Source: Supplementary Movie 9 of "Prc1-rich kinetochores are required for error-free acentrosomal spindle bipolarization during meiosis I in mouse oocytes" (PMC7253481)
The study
The authors film living mouse oocytes during meiotic maturation and test how the spindle, which forms here without centrosomes, is built. One protein they study is Prc1, which crosslinks antiparallel microtubules.

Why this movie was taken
It compares a control oocyte (left, "Control") with an oocyte given extra Prc1 by mRNA microinjection (right, "+Prc1"). Green is EGFP-Map4, marking microtubules; magenta is H2B-mCherry, marking chromosomes. By the paper's methods, frames are confocal projections of 11 planes 4 µm apart, taken every 5 or 6 min. The printed clock reads h:min:s and runs from 0 to about 11 h 36 min; in the matching figure, time is counted from nuclear envelope breakdown. No scale bar is printed. The oocyte strain is not stated for this movie. An asterisk appears in the left panel late in the movie; the text does not explain it.

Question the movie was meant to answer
Does raising the amount of Prc1 change how microtubules and chromosomes are organised over time in meiosis, and if so, when and in what way?

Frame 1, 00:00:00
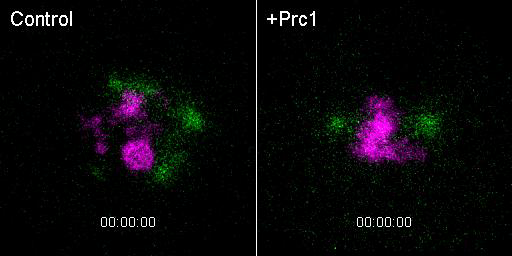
Each panel shows the nuclear region of a mouse oocyte resuming meiosis I. The oocyte must build a bipolar spindle around its 20 bivalents (paired homologous chromosomes), segregate the homologues and discard one set in a small polar body. It has no centriole-based centrosomes to define two poles. From other work, acentriolar microtubule-organising centres (MTOCs) and Ran-GTP made near chromatin nucleate microtubules, and motors and crosslinkers sort them over hours into two poles. Prc1 bundles antiparallel overlaps, so extra Prc1 could help poles form and hold together, or over-stabilise overlaps and disturb sorting, chromosome alignment or anaphase.

Both oocytes are at the very start, with no spindle yet, consistent with the time near nuclear envelope breakdown. In the control, H2B marks condensing chromatin still spread as separate clumps, including one large round mass, probably chromatin gathered around the nucleolus. EGFP-Map4 marks only weak microtubule patches around these clumps, probably at MTOCs. With extra Prc1, the chromatin is one irregular cluster with a faint Map4 focus on either side. These foci resemble poles, but no microtubule array joins them across the chromosomes, so this is not evidence of early bipolarity. The differing starting layouts may be ordinary oocyte-to-oocyte variation.

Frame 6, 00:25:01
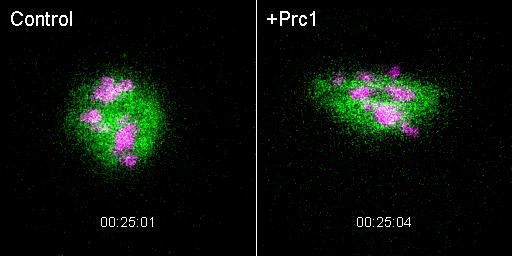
Both oocytes now nucleate microtubules strongly around their chromosomes, probably because nuclear envelope breakdown lets chromatin-driven Ran-GTP and the MTOCs act on cytoplasmic tubulin. The arrays take different shapes. In the control, the separate Map4 patches enlarge and fuse beside the chromatin within about 15 minutes, then round up into a ball with no obvious poles. With extra Prc1, microtubules appear among the chromosomes at about 10–15 minutes, bridging the two starting foci, and the array becomes about twice as long as wide along that axis. The foci I discounted as evidence of bipolarity therefore did foreshadow the array's long axis, though its ends narrow only gradually and form no clear pole.

Chromatin in both oocytes resolves into scattered clumps, probably pushed apart by the growing microtubules; neither has a metaphase plate. Extra Prc1 could favour early elongation by bundling antiparallel overlaps so that motors push the ends apart, but the two-sided starting layout or viewing angle could also explain this shape. Another control oocyte of the same study is also elongated this early, so the shape alone does not yet separate the conditions.

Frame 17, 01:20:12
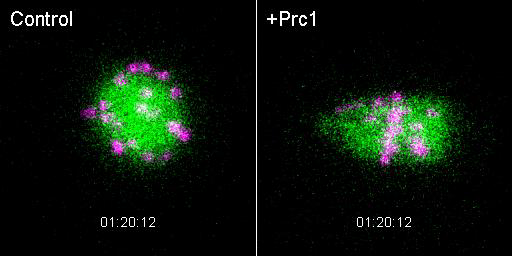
The control oocyte is still building a microtubule ball, while the Prc1-rich oocyte already gathers many chromosomes across an elongated spindle. In the control, the Map4-marked array becomes denser, stretches to about 1.3 times its width at 40–55 minutes, then rounds up again. Its chromatin clumps separate into small bodies, probably individual bivalents, mostly at the array's rim. Microtubules and chromosome-arm motors probably push them outward, as known in early mouse oocyte prometaphase, though an end-on view of a chromosome ring could look similar.

With extra Prc1, the array keeps its long axis, with one end tapering and the other blunt. The large chromatin mass loosens from about 45 minutes, and by 70 minutes many bivalents form a transverse band. Alignment is incomplete: a group lags toward the blunt end, and chromatin stretches along the edge toward the tapered one, perhaps under early kinetochore pulling. The telling difference is that this array does not round up. In the same study, another control that was elongated early, and a Prc1-depleted oocyte that began with foci on two sides, were both round by 75 minutes. That favours Prc1-stabilised overlaps, but the initial two-sided layout remains an alternative.

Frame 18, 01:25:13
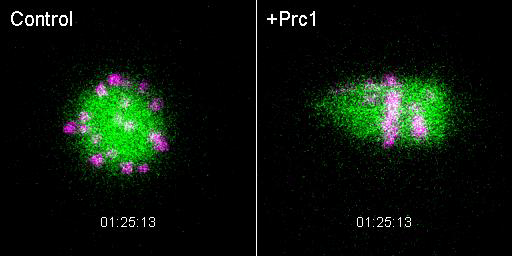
The Prc1-rich oocyte tightens chromosome alignment, while the control's bivalents largely hold their places around the microtubule ball. With extra Prc1, the loose transverse group becomes a narrower, straighter band across the elongated Map4 array within five minutes. Kinetochore attachments and motors on the chromosome arms are probably balancing forces toward the two ends, although a slight rotation toward a side-on view would also sharpen the band. Alignment is still incomplete: the group on the blunt-end side remains separate, and thin chromatin still extends along the edge toward the tapered end.

In the control, the ball and its bivalents drift together with little rearrangement, so the chromosomes are probably held by the microtubule array rather than diffusing freely. A few bivalents still lie over the ball's interior. That fits a shell around it better than the end-on ring I raised earlier, but a projection cannot exclude an incomplete ring.

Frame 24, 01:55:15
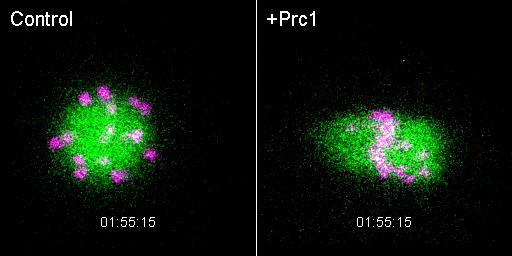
The Prc1-rich oocyte is still correcting chromosome positions on an already elongated spindle, while the control remains a ball with no axis. With extra Prc1, the chromatin reaching toward the tapered end largely draws back into the central band by about 1 h 50 min, leaving one small body on that side. The lagging group near the blunt end stays compact until about 1 h 45 min, then breaks into separate bodies, some trailing along the spindle edge back to the band. These bivalents are probably changing attachments and moving toward the equator, although spindle rotation could contribute. The band now bends, so the tightening I described was not steady progress to a metaphase plate. The tapered end also broadens, suggesting that this pole is not stably focused.

In the control, bivalents shift and pair up locally but stay mostly at the rim. Thirty minutes without elongation makes the difference in spindle shape persistent, though this is still one oocyte of each kind.

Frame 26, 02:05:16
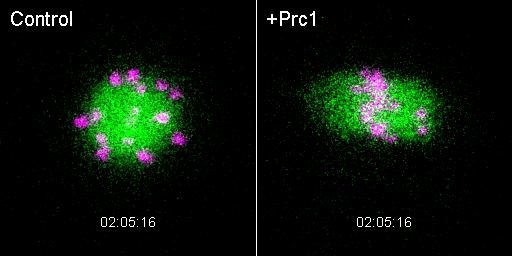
The Prc1-rich oocyte brings more bivalents to the spindle equator, but two stay stranded near the blunt end. Most chromatin trailing along the spindle edge joins the central band within the first five minutes, leaving one small body just outside it. The lone body on the tapered side then closes in, first as a streak toward the band and by 2 h 05 min as a bulge almost touching it. Recruitment from both sides suggests that the two half-spindles can both support congression, probably through kinetochore attachments and chromosome-arm motors. The two stranded bivalents keep their distance while their neighbours move, so they may be attached mainly to the nearer pole. The band is still bent and uneven, not a metaphase plate.

In the control, the ball drifts but the bivalents keep nearly the same arrangement. This near-rigid movement supports the idea that the microtubule array holds them, with still no sign of an axis.

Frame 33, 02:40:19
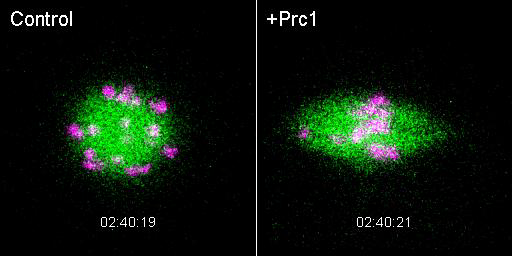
The Prc1-rich oocyte now shapes a two-ended spindle, but chromosome alignment remains reversible. The two bivalents stranded near the formerly blunt end set off one after the other: one approaches the equator by 2 h 10 min, while the other lingers until about 2 h 15 min and is nearly in by 2 h 20 min. Any attachment to the nearer pole was therefore temporary. Meanwhile, a body appears on the opposite side at 2 h 20 min and moves outward, reaching that end by 2 h 40 min. A second body follows it out by 2 h 30 min and lies close behind at 2 h 35 min, but by 2 h 40 min the only other outlier is back beside the band. Bivalents are probably losing and remaking kinetochore attachments, with pole-directed pulling sometimes beating congression.

The Map4 array also lengthens, and its blunt end draws to a point by 2 h 30–40 min. Motors probably focus microtubule ends there while Prc1-bundled overlaps help hold the halves together, though spindle rotation could contribute.

The control's ball keeps its shape and its bivalents barely rearrange, so it still has no axis at 2 h 40 min.

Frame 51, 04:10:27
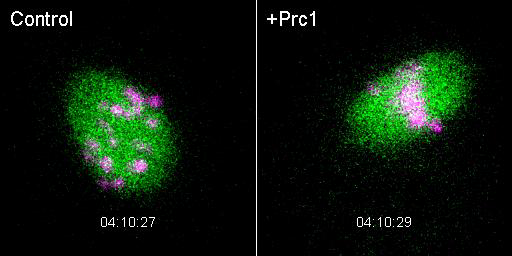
The control oocyte is at last giving its microtubule ball an axis, hours after the Prc1-rich one. Its ball swells slightly and by 3 h 40 min has a dimmer Map4 centre, with bivalents crowding on two opposite sides. It then lengthens at right angles to the line between those groups, becoming a clear oval with broad ends by 4 h 10 min. The bivalents leave the rim for a wide, loose belt across it. Motors are probably sorting microtubules and MTOCs into two poles, although an end-on spindle tipping toward side view could contribute.

With extra Prc1, the outlying bivalent lingers at the pole until about 3 h, then travels back along the half-spindle and reaches the band by 3 h 25 min. Congression therefore works even from the pole in this oocyte. The band loosens around 3 h 25 min before condensing into a thicker plate, with a body again about halfway out on the same side from 3 h 45 min, close to the plate by 4 h 10 min. Meanwhile the spindle turns, shifts and shortens, and both ends become rounded. The pole focusing I described was therefore temporary, unless spindle tilt explains the shortening.

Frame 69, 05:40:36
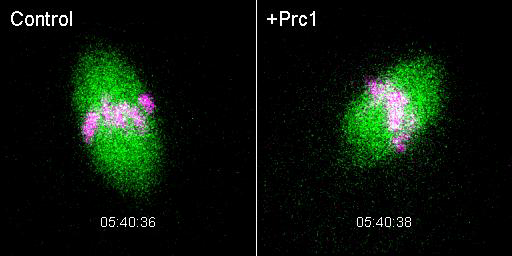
The control oocyte now has a real bipolar spindle and gathers its bivalents on it within about an hour, with one relapse on the way. Its Map4 array lengthens slightly and narrows by about 15%. Tipping of an existing spindle into side view should not narrow it, so that alternative from my last note weakens, and motor-driven sorting into two poles is more likely. By 4 h 40 min the loose belt has gathered into an oblique band with one bivalent left in a half-spindle, which joins by 4 h 45 min. The band then loosens into clumps, and at 5 h–5 h 05 min one bivalent lies about halfway toward the opposite pole before returning by 5 h 10 min. The band tightens across the spindle at 5 h 10–25 min, then arches slightly. A defined axis probably lets kinetochores engage opposite poles, while early attachments are still being remade.

With extra Prc1, the stray body rejoins and a fairly straight plate forms by about 4 h 40 min, but it bends again, and bodies separate at its edge around 5 h 25 min before drawing closer. The spindle stays about 15% shorter than the control's, with much the same proportions until the control narrows further. Alignment is still reversible in both oocytes, so early elongation has not made it steadier here. Neither oocyte has entered anaphase.

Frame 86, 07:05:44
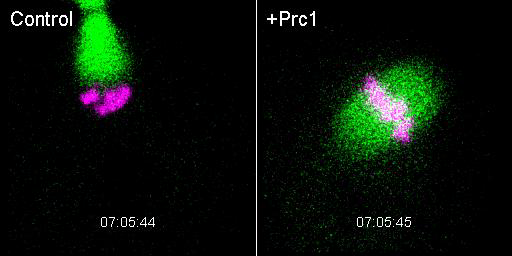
The control oocyte separates its homologues and starts closing the bridge between them, while the Prc1-rich oocyte holds at metaphase. In the control, the arched band straightens into a plate by 5 h 55 min that lasts to 6 h 40 min, but a small, dim H2B body lies about halfway to one pole for most of that time. It is fainter than a stray bivalent was earlier, so it may be an unpaired chromosome or a fragment, or a bivalent dimmed by depth. Anaphase proceeds regardless, and in mouse oocytes rare misaligned chromosomes are known not to block it (PMC3898714). Two sets have parted by 6 h 45 min and lie near opposite ends of a longer spindle by 6 h 50 min, so APC/C has probably triggered separase to cut arm cohesin. Map4 dims at the midzone, perhaps where antiparallel overlaps exclude it. The central spindle then brightens and is pinched to a waist by 7 h, which fits a furrow squeezing it during polar body extrusion; one set has left the field.

With extra Prc1, a plate re-forms by 5 h 55 min and lasts over an hour despite ragged edges, as thin as the control's, so alignment is steadier than I judged. The spindle is about 18% shorter than the control's before anaphase and no wider. Delayed anaphase could reflect checkpoint signalling or excess Prc1, but ordinary timing variation remains possible.

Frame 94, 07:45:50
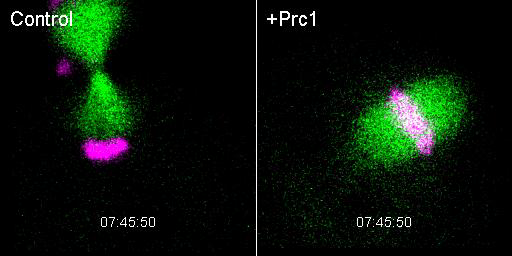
The control oocyte consolidates its division into two halves, while the Prc1-rich oocyte still holds its homologues at the equator. In the control, the second half of the spindle swings into view by 7 h 20 min, bent against the first. It then straightens into an hourglass around a tight waist, supporting my reading of a furrow squeezing the central spindle. Map4 stays bright beside the waist but dims at its centre, as expected where antiparallel overlaps mature into a midbody. Map4 also thins toward the nearer chromosome set, whose two clumps merge into one compact bar by about 7 h 25 min. A dim H2B body lies beside the other half, perhaps a displaced chromosome or part of that set; its partial view cannot settle this.

With extra Prc1, the plate stays ragged at one edge until about 7 h 30 min, then straightens and narrows by 7 h 45 min. Better alignment without separation is compatible with APC/C still being restrained, about an hour after the control's anaphase.

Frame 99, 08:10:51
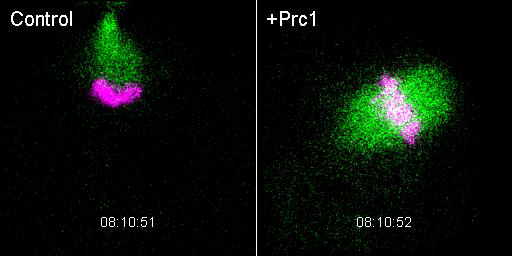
The control oocyte is probably maturing its central spindle into a midbody, while the Prc1-rich oocyte keeps its homologues at the equator. In the control, the Map4 gap at the waist becomes clearer by about 8 h, flanked by the bright tip of the nearer half. This fits crosslinker-packed overlaps excluding Map4, though microtubule loss there would look similar. The nearer half keeps its length, so its chromosomes are no longer moving apart from the waist. They stay compact, as expected for an oocyte going to meiosis II without rebuilding a nucleus, and their bar bends into a cup opening toward the midzone, perhaps as kinetochore and midzone forces relax. The dim H2B body shifts away from the waist alongside the other half before both leave view, so it probably belongs to that side.

With extra Prc1, the plate flexes without coming apart: it bows at about 7 h 55 min, is nearly straight again at 8 h 05 min, and bulges slightly at its edges by 8 h 10 min, while its thickness hardly changes. Bivalents probably still shift a little on the short spindle, but the equator holds them, without anaphase.

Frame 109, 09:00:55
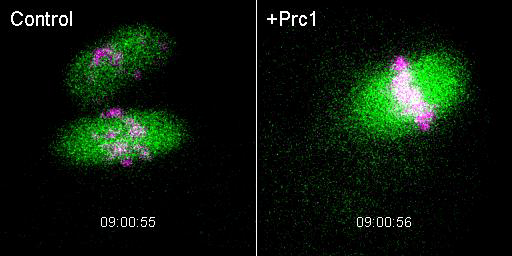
The control oocyte has gone straight into meiosis II, while the Prc1-rich oocyte remains in metaphase I more than two hours after the control's anaphase. In the control, the compact chromatin loosens and widens by 8 h 20 min. The central-spindle bundle then shrinks to a faint tuft by 8 h 35 min as Map4 gathers into an oval, lying across the old anaphase axis with the chromosomes along its outer edge. By 8 h 45–50 min the chromosomes, now probably separate sister-chromatid pairs, are scattered within it. Recovering CDK1 activity probably drives this remodelling. Unlike the first spindle, this array is elongated from the start, perhaps because it inherits already organised microtubules and MTOCs, or because meiosis II bipolarity depends less on kinetochores, as other work finds (PMC12214816). By 9 h the chromosomes sit loosely around its middle, not yet on a plate. The other set has its own dimmer array, possibly in the polar body, though no cell outline confirms that.

With extra Prc1, the plate straightens briefly, then bends a little again on a short spindle. The delay alone does not show a block, because another control oocyte of the same study separated its homologues only at about 15 h.

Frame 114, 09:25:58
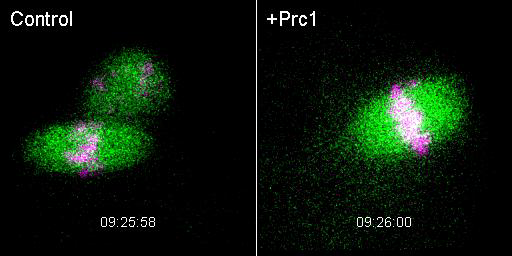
The control oocyte now gathers its chromosomes onto the meiosis II spindle. From loose scatter at 9 h, they draw in toward the middle of the elongated Map4 array and form a ragged transverse band by 9 h 20 min. Sister kinetochores are probably engaging opposite poles. About 45 minutes separate this spindle's oval stage from the band, close to the hour or so this oocyte needed in meiosis I once its ball became oval. An existing axis thus seems to be what makes alignment quick; meiosis II mainly skips the long ball stage.

The sister array behaves differently: it becomes rounder, stays dim, and its main chromatin clump splits into groups that end up on opposite sides, without a plate. A polar body with limited spindle-building capacity would explain this, though the array also turns in view.

With extra Prc1, the plate persists on a short spindle, and a small body projects from one edge by 9 h 20 min. It still shows no anaphase, more than two and a half hours after the control's.

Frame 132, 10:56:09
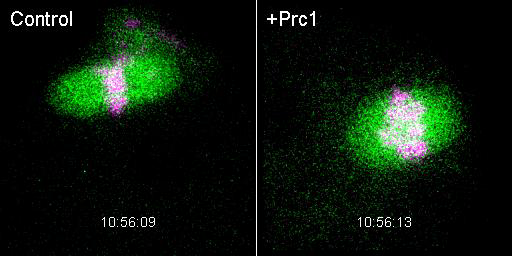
The control oocyte settles its chromosomes on the meiosis II spindle, while the Prc1-rich oocyte still has not separated its homologues about four hours after the control did. In the control, the ragged band narrows to a plate by 9 h 46–51 min, then zigzags from about 10 h 06 min. One chromosome slides along the spindle's edge to about halfway toward a pole at 10 h 31–36 min and is back by 10 h 46 min; a straight, compact plate stands at 10 h 56 min. Kinetochore attachments are probably being corrected until tension is balanced. My earlier note called alignment quick, but only the band forms fast; a lasting plate takes longer. Mouse eggs normally then wait here, with Emi2 restraining APC/C, though arrest is not shown yet. The sister array stays dim and its chromatin scatters into separate bodies, still without a plate.

With extra Prc1, the narrow plate of 9 h 56 min broadens from about 10 h 11 min into a thick mass with a Map4-rich middle, and the spindle looks rounder. A chromosome ring tipping toward the viewer fits best, and another control's plate opened in the same way during a long metaphase I, though loosening alignment could contribute. No two separated sets appear, so this is not anaphase.

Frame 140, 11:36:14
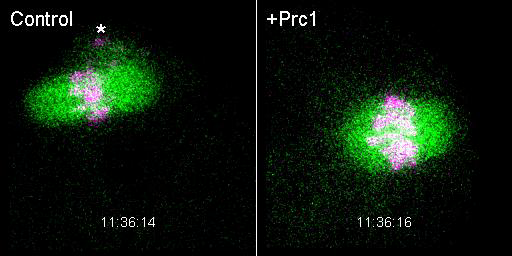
Neither oocyte separates chromosomes as the movie ends: the control stays in metaphase II, and the Prc1-rich oocyte in metaphase I, over four and a half hours after the control's first anaphase. The control's spindle stays elongated, but the straight plate I took as settling bends within five minutes, tightens around 11 h 16 min, then loosens, with a group at one edge partly detached. Its kinetochores are probably still adjusting, and 40 minutes is too short to prove Emi2-dependent arrest. The asterisk follows the dim sister array, probably marking the polar body.

With extra Prc1, the thick chromatin opens around a Map4-rich centre by 11 h 21 min, and then a Map4 strand crosses between two groups. That gap runs along the spindle axis, so it fits a tilted chromosome ring threaded by microtubules, not anaphase. In this pair, extra Prc1 accompanies lasting early elongation but no homologue separation. Disturbed attachments with checkpoint signalling could explain this, but neither is measured, and another control of the same study stayed in metaphase I until about 15 h, so slow but ordinary timing is not excluded.

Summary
A mouse oocyte without centrosomes must sort microtubules, nucleated around chromatin and probably at MTOCs, into two poles so that kinetochores can pull homologues apart. The control did this slowly. Map4-marked microtubules formed a ball within about 25 min, stretched briefly at 40–55 min, then stayed round, with bivalents mostly at the rim, until about 3 h 45 min. The ball became oval by 4 h 10 min and narrowed over the next hour or so as bivalents gathered at its equator, with a relapse at about 5 h. A plate held from 5 h 55 min to 6 h 40 min, with one small H2B body off it, and homologues had parted by 6 h 45 min. The central spindle narrowed and was dismantled by 8 h 35 min as a meiosis II spindle formed; its chromosomes made a band by 9 h 20 min and stayed in metaphase II.

With extra Prc1, the array was elongated by 25 min, never rounded up, and had a chromosome band by 70–85 min. Bivalents kept leaving and rejoining it for hours. The spindle later became short, 15–18% shorter than the control's. A plate as thin as the control's then held from 5 h 55 min to about 10 h, before the chromatin thickened, probably by tilting. Homologues never visibly separated by 11 h 36 min.

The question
Partly. The firmer change is early: with extra Prc1 an elongated, two-sided array with premature congression replaces the prolonged ball stage (compare 1 h 55 min). Another control in the study was also elongated in its first hour but was round by 75 min, as was a Prc1-depleted oocyte that began with two-sided foci, so the difference is that this array does not round up. Elsewhere, extra Prc1 rescues bipolarity in oocytes lacking Ndc80 (PMC12214816), which supports a causal role.

Late, the control divides and enters meiosis II while the Prc1-rich oocyte keeps a short metaphase I spindle (compare 8 h 10 min and 11 h 36 min). This is weaker evidence: other controls of the study divided at about 7 h 45 min and 15 h. Late misalignment is not shown, and the control's band also wavered around 5 h. Map4 does not show overlaps, the starting layouts differ, and one oocyte per condition with unmeasured Prc1 dose prevents a firm causal answer.

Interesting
Early elongation did not bring early anaphase or early stable alignment. Early bipolarity need not itself be harmful: with MPS1 inhibited, speeding it up by KIFC1 improved alignment (PMC12214816). Extra crosslinking might instead resist KIF11-driven sliding and leave bivalents poorly stretched; oocytes with half the Kif11 gene dose also elongate poorly and delay or block anaphase (PMC12457643). The mismatch is clear, the cause speculative. Imaging Mad2, cold-stable kinetochore fibres and securin, then inhibiting Mps1 in Prc1-rich oocytes, would test it.

The control's meiosis II array was elongated from its first clear appearance, across the old anaphase axis, with no ball stage. Inherited microtubules or MTOCs may supply polarity, or meiosis II may rely on pathways that need kinetochores less (PMC12214816). I am fairly confident of the shape, less so of its source. Photoactivated tubulin and MTOC markers could trace inheritance; briefly depolymerising microtubules after anaphase should restore a ball if it matters.

The sister array, probably in the polar body, stayed dim while its chromatin scattered. Limited tubulin, cofactors or CDK1 activity could explain this; confidence is moderate, as it partly leaves view. A membrane marker, a CDK1 sensor and oocytes forced to make larger polar bodies would help.

